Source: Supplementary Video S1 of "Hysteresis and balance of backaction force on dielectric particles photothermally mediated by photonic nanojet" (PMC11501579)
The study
The authors shine collimated near-infrared laser beams through suspensions of polystyrene microspheres or human breast cancer cells in a glass cuvette, film the particles from the side, and work out the force on them from their speed.

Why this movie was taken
It is one of a pair testing two beams entering from opposite sides at different power ratios. Live MDA-MB231 cells are suspended in PBS. A pulsed mode-locked fibre laser (1576 nm, 616 mW here) enters from the left of the field and travels right; a continuous Raman laser (1.65 µm, 211 mW) enters from the right and travels left. The companion movie uses a lower power for the left laser. Single panel, bright-field, through a 20× objective at right angles to the beams, with a central block to raise contrast. The green colour is most likely the illuminating LED (530 nm model in the paper's basic setup); no fluorescent marker is described. Camera rate is given only as 20-50 frames per second; no clock or scale bar is visible in the frames supplied.

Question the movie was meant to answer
Do the suspended cells move under this combination of beam powers, and if so in which direction, how fast, and do all cells behave alike?

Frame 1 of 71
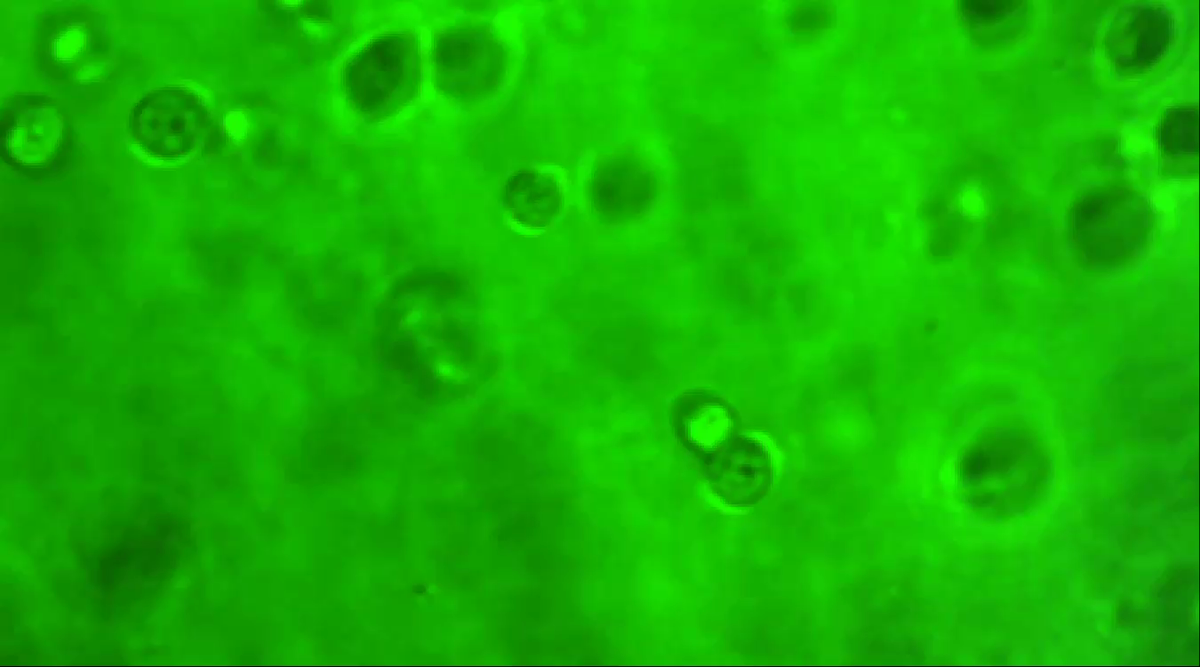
These are MDA-MB231 breast cancer cells taken off their substrate and suspended in PBS. On a surface they spread and crawl, but without adhesions the tension of the actomyosin cortex normally pulls a cell into a sphere, and almost every cell here is round. A suspended cell has no effective way to swim over such short times, so sustained travel would have to come from outside: photon momentum from light scattered or absorbed by the cell, flow in buffer warmed by the near-infrared beams (water absorbs at both wavelengths), or sinking. Viscous drag balances the push almost instantly, so speed reports force. The experiment sets a 616 mW pulsed beam against a 211 mW continuous one and asks which way cells go.

Cells lie at many depths. A few in focus have crisp rims and dark internal granules, probably organelles or vesicles; others are blurred discs or have bright centres, because a cell denser than buffer acts as a weak lens. That brightness therefore says little about viability. Cell size also seems to vary, and at least one pair touches, perhaps adhering or merely overlapping in depth; a true doublet would feel different drag and optical force. One frame cannot show motion, so this is the positional baseline.

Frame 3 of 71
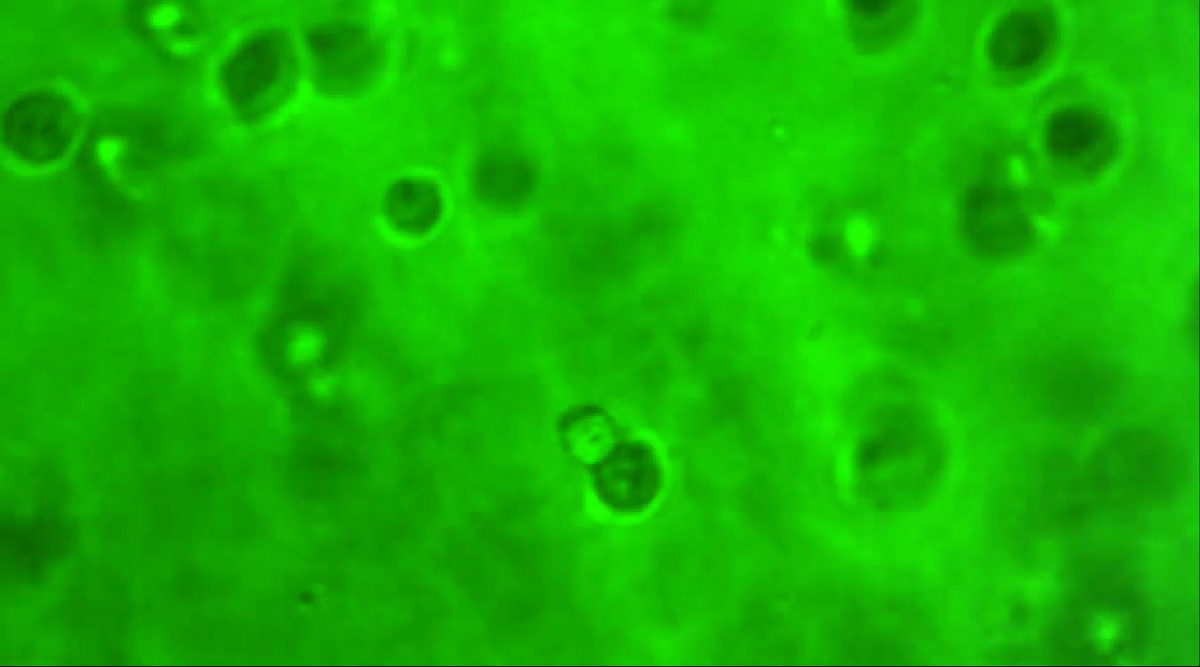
The whole suspension is being carried leftward, with the weaker continuous Raman beam and against the stronger pulsed one. Sharp and blurred cells alike travel about one and a half cell diameters, in similar steps across both intervals. Specks far smaller than a cell keep pace. A direct optical push should give different speeds to particles of different size and composition, so the near-uniform drift points more to moving buffer, perhaps thermal convection or residual flow, with any photon force added on top. Movement of the cuvette or stage would look similar.

The match is not perfect: some blurred cells lag slightly and drift up while several sharp ones drift down, which fits flow that varies with depth. Several cells also change contrast, so they are probably shifting relative to the focal plane rather than changing physiologically. The central pair stays in contact but turns slightly. Adhesion is possible, but separate neighbours also travel together, so it is unproven. The cells remain largely round, with no obvious blebbing or lysis.

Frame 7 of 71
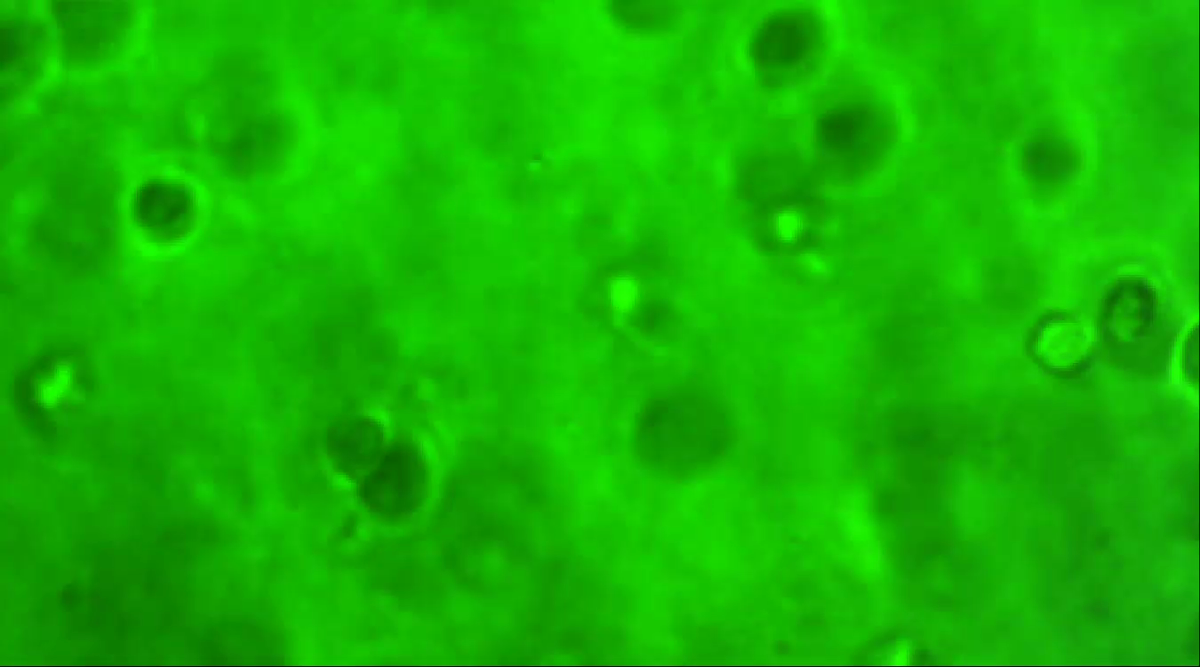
The buffer is still carrying the whole suspension leftward, with the weaker Raman beam, at a steady pace: in-focus cells gain three to four diameters in near-equal steps. Drag should cancel any push almost instantly, so constant speed means constant drive, whether flow or force. Cells and tiny specks agree to within about a fifth, still favouring flow over a size-dependent optical push.

The clearest difference between cells is vertical. Bright-centred cells sink relative to their neighbours while blurred dark ones rise. At right of centre, a bright spot slides down off a dark disc, so these were probably two cells overlapping at different depths. Cuvette translation alone would not separate them; depth-dependent convection could. I earlier said several sharp cells drift down, but here those stay nearly level and the bright-centred cells descend.

The doublet travels together, still in contact, making adhesion more plausible; its smaller member darkens, probably by changing focal depth. Newly arriving granular cells keep smooth rims, without visible blebbing.

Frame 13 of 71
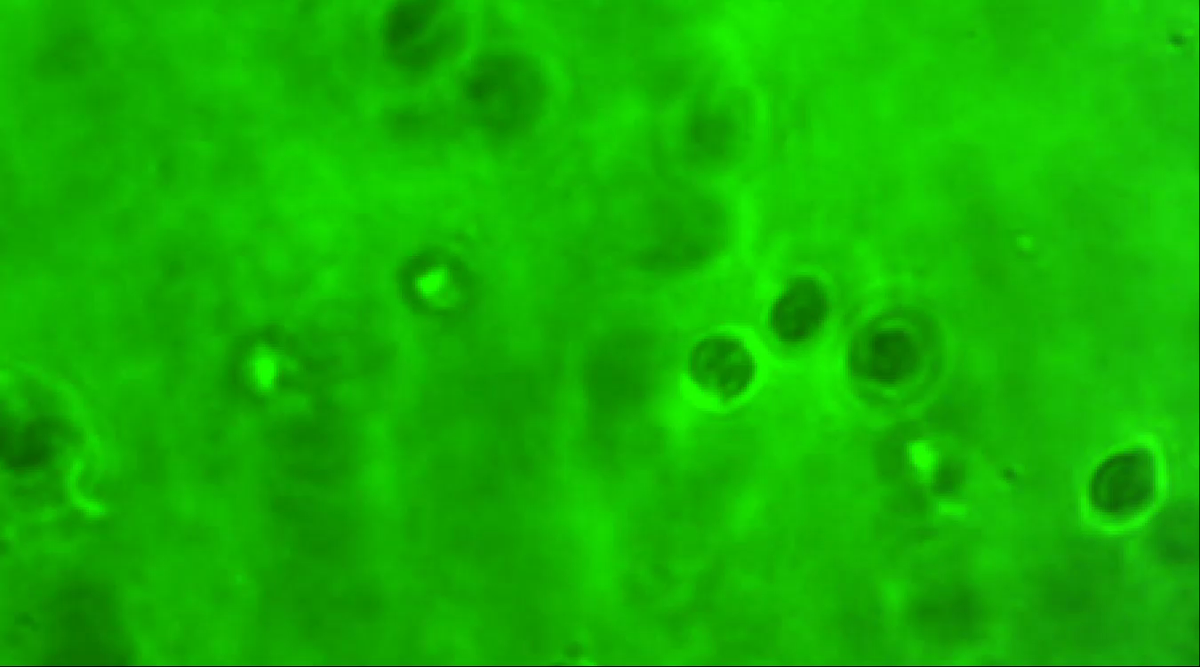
The flow keeps carrying the cells in the Raman beam's direction. They cover about five more diameters at nearly the same step per frame, so the drive has neither faded nor built up.

New here is a steady change in depth. A granular cell right of centre turns from bright-centred to dark with a bright rim, as expected of a weak lens crossing focus; the larger cell behind it develops wide rings, probably leaving focus. Swelling or death would not produce this ordered sequence. The granular cell also sinks more and more slowly as it darkens, while bright-centred cells still sink and blurred dark ones rise. Vertical motion therefore tracks depth, which suggests, but does not prove, a convective roll across the beam axis.

The granular cell sinks relative to its nearest neighbour, so the line joining them steepens, but their spacing hardly changes (within about 5%). The neighbour is already further past focus, so they are probably passing at different depths; whether they touch cannot be told. The doublet turns toward horizontal while staying in contact, consistent with adhesion and shear, and is now leaving the field.

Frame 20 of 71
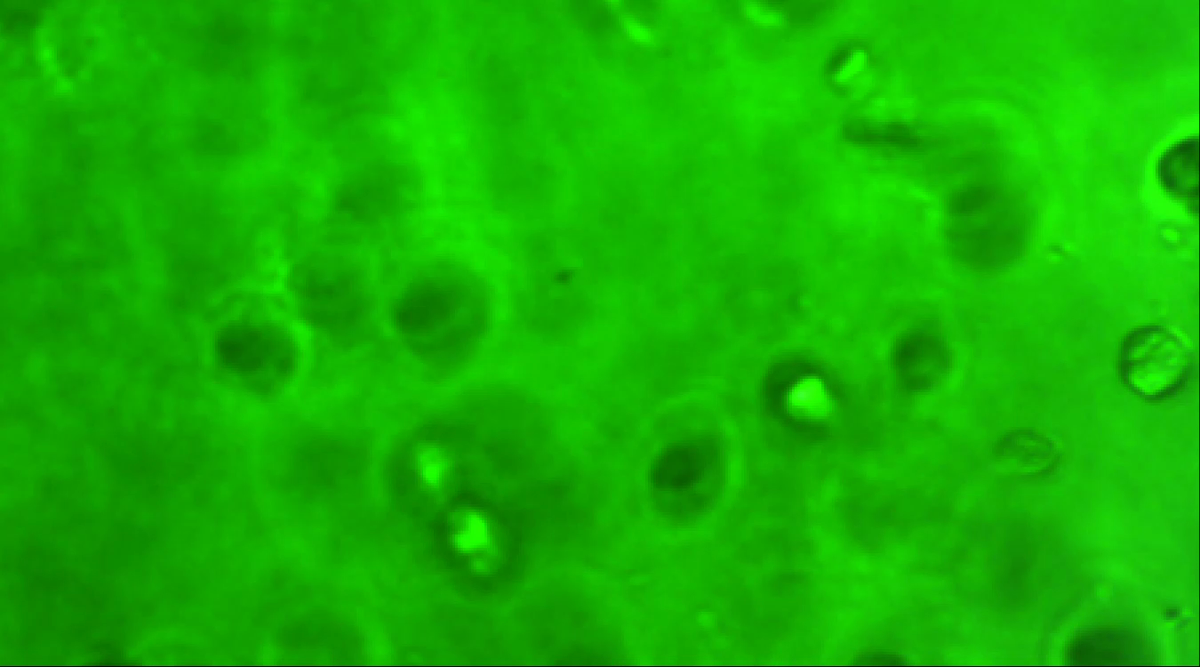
The buffer still carries the whole suspension in the Raman beam's direction, about seven more cell diameters. A shared double-length step just after frame 13 is more likely a skipped frame than a burst of force, because the pace is otherwise steady. A speck far smaller than a cell matches them within about a tenth, again favouring flow over size-dependent photon push.

The granular cell followed earlier now completes a sequence: it sank while bright-centred, levelled off in focus, and rises as it blurs to a dark disc. Its two neighbours also blur and rise, while bright-centred cells behind them keep sinking. One individual reversing direction as it changes depth strengthens the convective-roll idea; sinking, crossing and rising would suit the roll's lower limb, though heating is not shown directly.

A newly arrived granular cell is round with a smooth rim. A paler, flattened body nearby could be debris or a damaged cell.

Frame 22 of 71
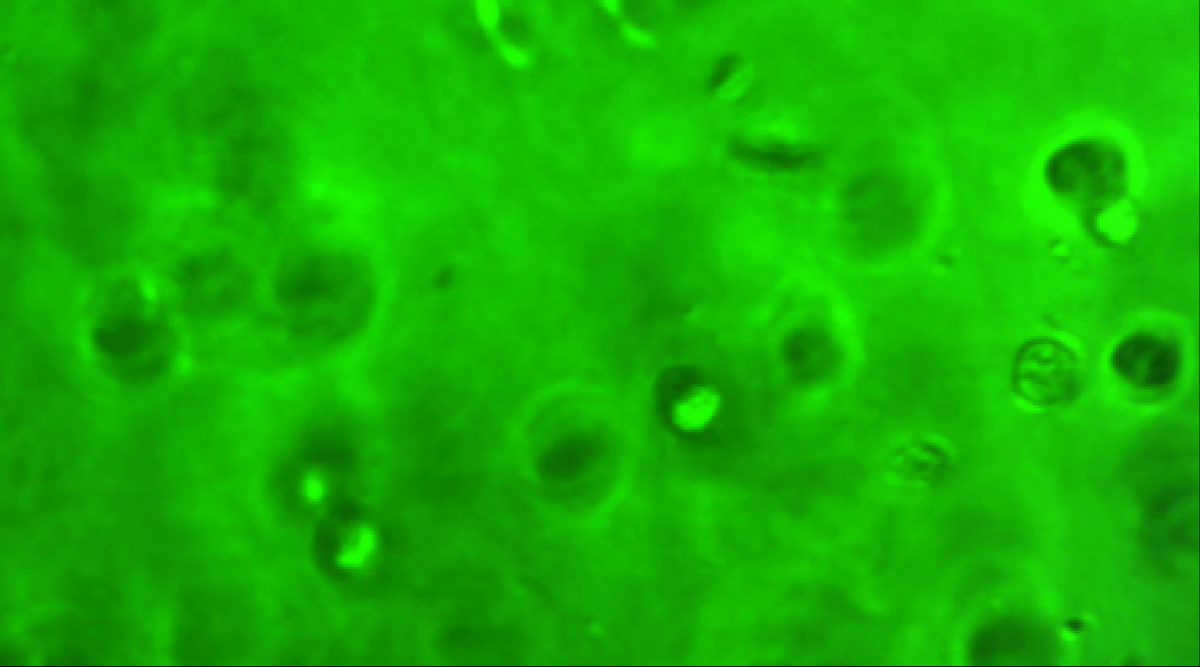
The buffer is still carrying cells steadily in the Raman beam's direction, about one and a half diameters in two equal steps. Cells furthest downstream move roughly 10-20% faster than those entering, which suggests velocity varies across the flow, though differences in depth could contribute. Tiny specks keep pace with nearby cells, again favouring flow.

The depth pattern holds: bright-centred cells sink while blurred dark ones rise. The granular cell's coarse bright patches resolve into fine granules inside a complete rim, so it is probably coming into focus, with no sign of damage. The flattened body beside it also sharpens, showing an outline and internal texture; this favours a small, shrunken or damaged cell over featureless debris, but does not settle its viability.

Upstream, a dark cell enters with a small bright-centred body at its lower edge. Their opposite contrast suggests overlap at different depths, although an attached cell or bleb remains possible while they travel together.

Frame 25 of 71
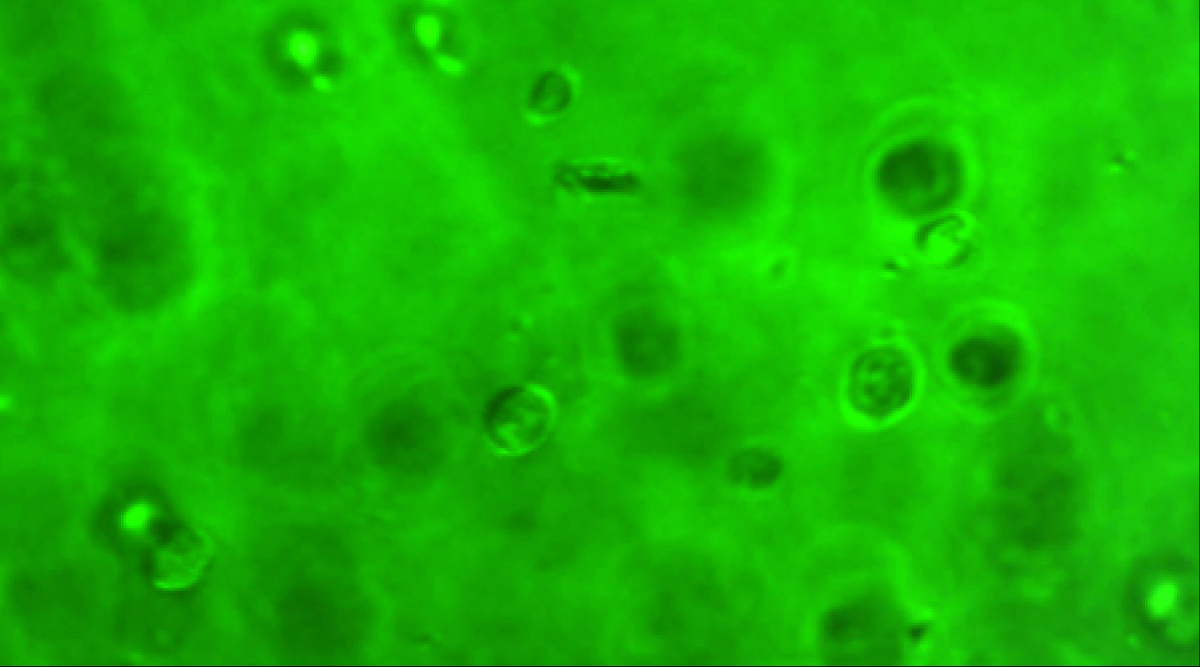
The flow still carries the cells steadily in the Raman beam's direction, by about two and a half diameters in three near-equal steps. Every cell I can follow through a change of focus also crosses depth in the same order, from bright-centred to sharp to dark, so the buffer also has a component along the viewing axis.

Vertical speed is graded, not just reversed: the brightest-centred cells sink fastest, nearly focused ones slowly, the dark cells just past focus stay almost level, and the most blurred discs rise. That smooth gradient suits rotation, as in the lower part of a convective roll, better than cells simply settling under gravity.

The bright body under the dark cell sinks away from it and resolves into a small rimmed body, so a bleb is now unlikely. The lower-left pair does the opposite: its upper, brighter member sinks faster and comes to overlap its partner. Such contacts can therefore be projection. The flattened body stays oval as it passes through focus, so that shape is real, though its viability remains unknown.

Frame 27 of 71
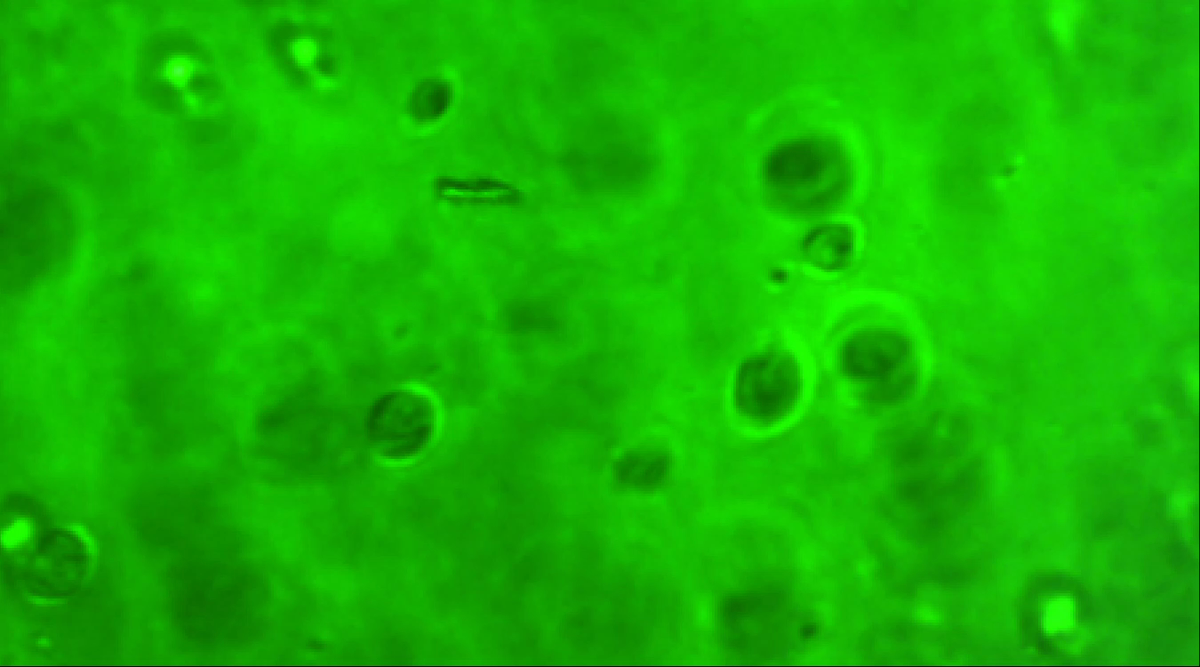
The buffer is still carrying the suspension in the Raman beam's direction, by about one and a half cell diameters in two near-equal steps. A stiff, straight-edged rod, too angular for a suspended cell and probably debris, comes into focus and keeps pace with the small round cell above it to within a few percent. Direct photon push should depend on shape and composition, so this match adds to the case for flow. The rod also stays parallel to its travel and hardly turns, so it feels little net rotation here.

The speed gradient persists: cells leaving downstream move about 10-15% faster than those entering.

The granular cell and the small rimmed body darken together as they cross focus and stop or slow their sinking, while bright-centred cells still descend and the most blurred rise. The granular cell looks slightly egg-shaped. Just above its upper rim rides a faint body much smaller than a cell, separated from it by a bright halo at first and then merging with it as both blur into an apparent cap. That makes a neighbouring particle more likely than a bleb; there is no sign of lysis.

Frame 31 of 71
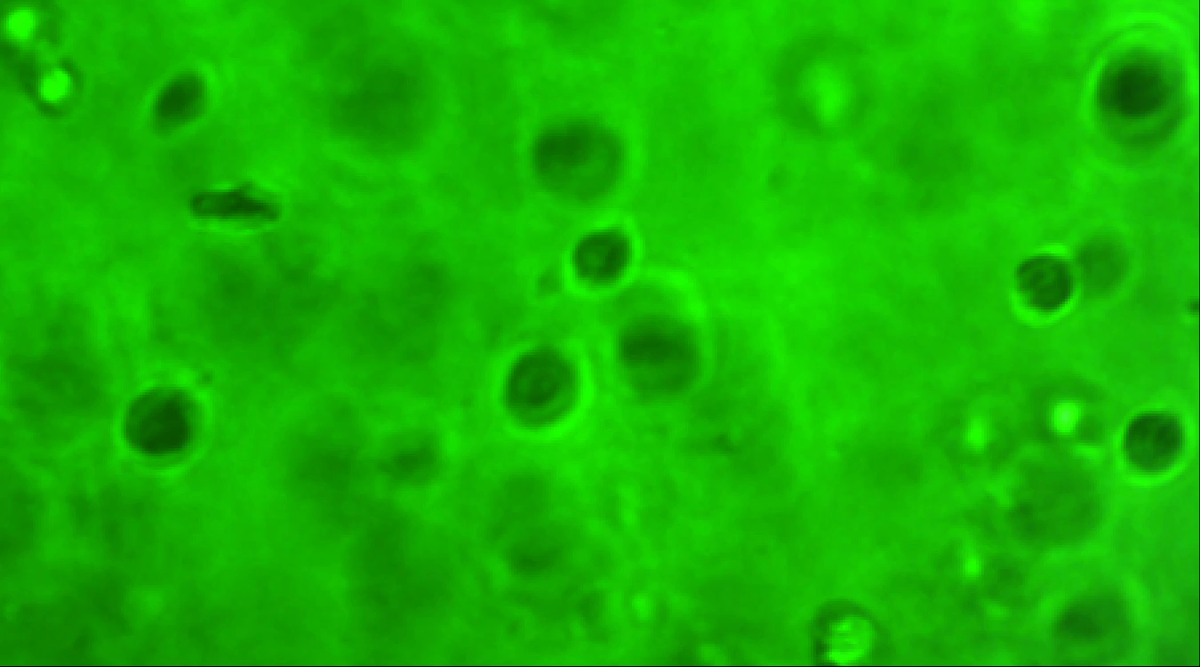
The flow keeps carrying every cell in the Raman beam's direction, about three diameters in four near-equal steps. Cells leaving still outpace those entering by roughly 10%, while the pace itself does not change with time, so the flow looks steady but speeds up along its path.

The egg-shaped granular cell becomes round and loses its upper cap as it moves further out of focus. This makes a bleb less likely than an optical effect or a separate particle overlapping the rim, though the frames alone do not exclude retraction. The small rimmed body still sinks slightly while the blurred disc below it rises, so they converge in projection, probably at different depths.

The rod looked straight-edged before; it now appears broader, darker and ragged while its long axis stays along the flow. It may be a flake rolling about that axis, as a convective roll across the beams could cause, but defocus could contribute. Round granular cells entering upstream have complete rims and show no lysis.

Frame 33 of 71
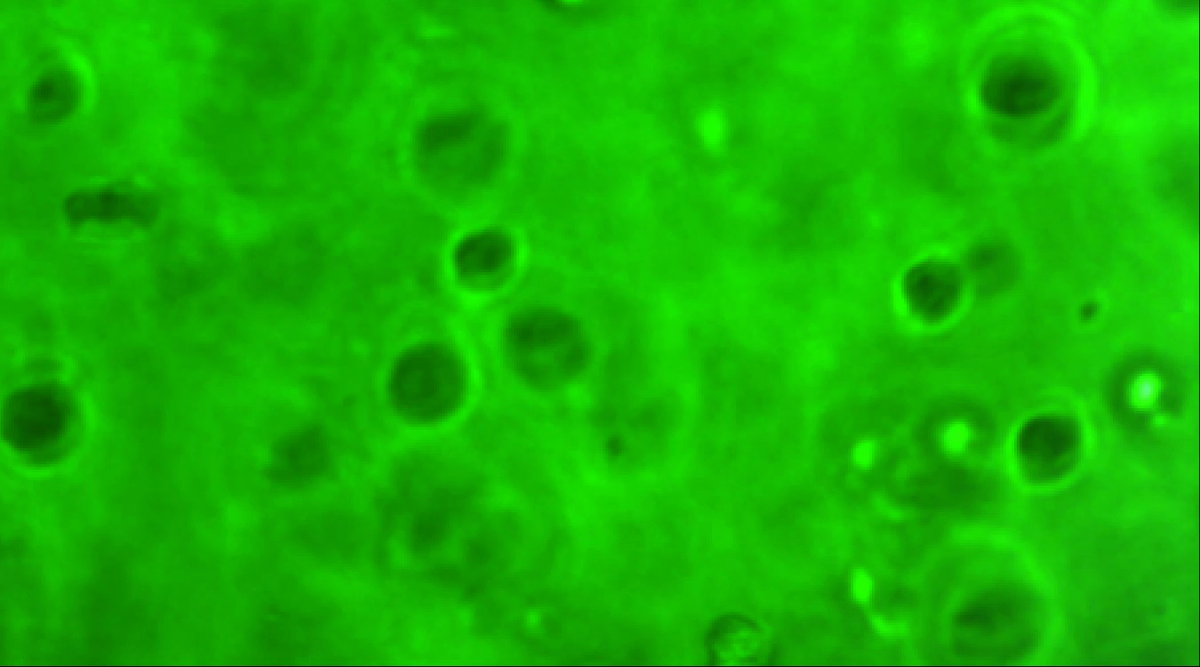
The flow is still carrying every cell in the Raman beam's direction, about one and a half diameters in two near-equal steps. A tiny speck newly arrived upstream matches the focused cell beside it to within about 5%, so drag from moving buffer still explains the travel better than a size-dependent optical push. Downstream cells remain about 10-15% faster.

Sinking remains graded by depth: bright-centred cells descend fastest, nearly focused ones slightly, and blurred discs stay level or rise. Upstream, a focused cell sinks slightly while its blurred partner stays level, so they probably overlap at different depths, though contact remains possible.

The small body above the rod looks oblong and tilted at first, then rounder. A flattened particle tumbling in sheared flow could do this, but it also blurs, so its shape is uncertain; active reshaping seems unlikely. The rod pales and blurs as well, which makes defocus a stronger explanation for its earlier broadening, although rolling is still possible. No cell shows clear lysis.

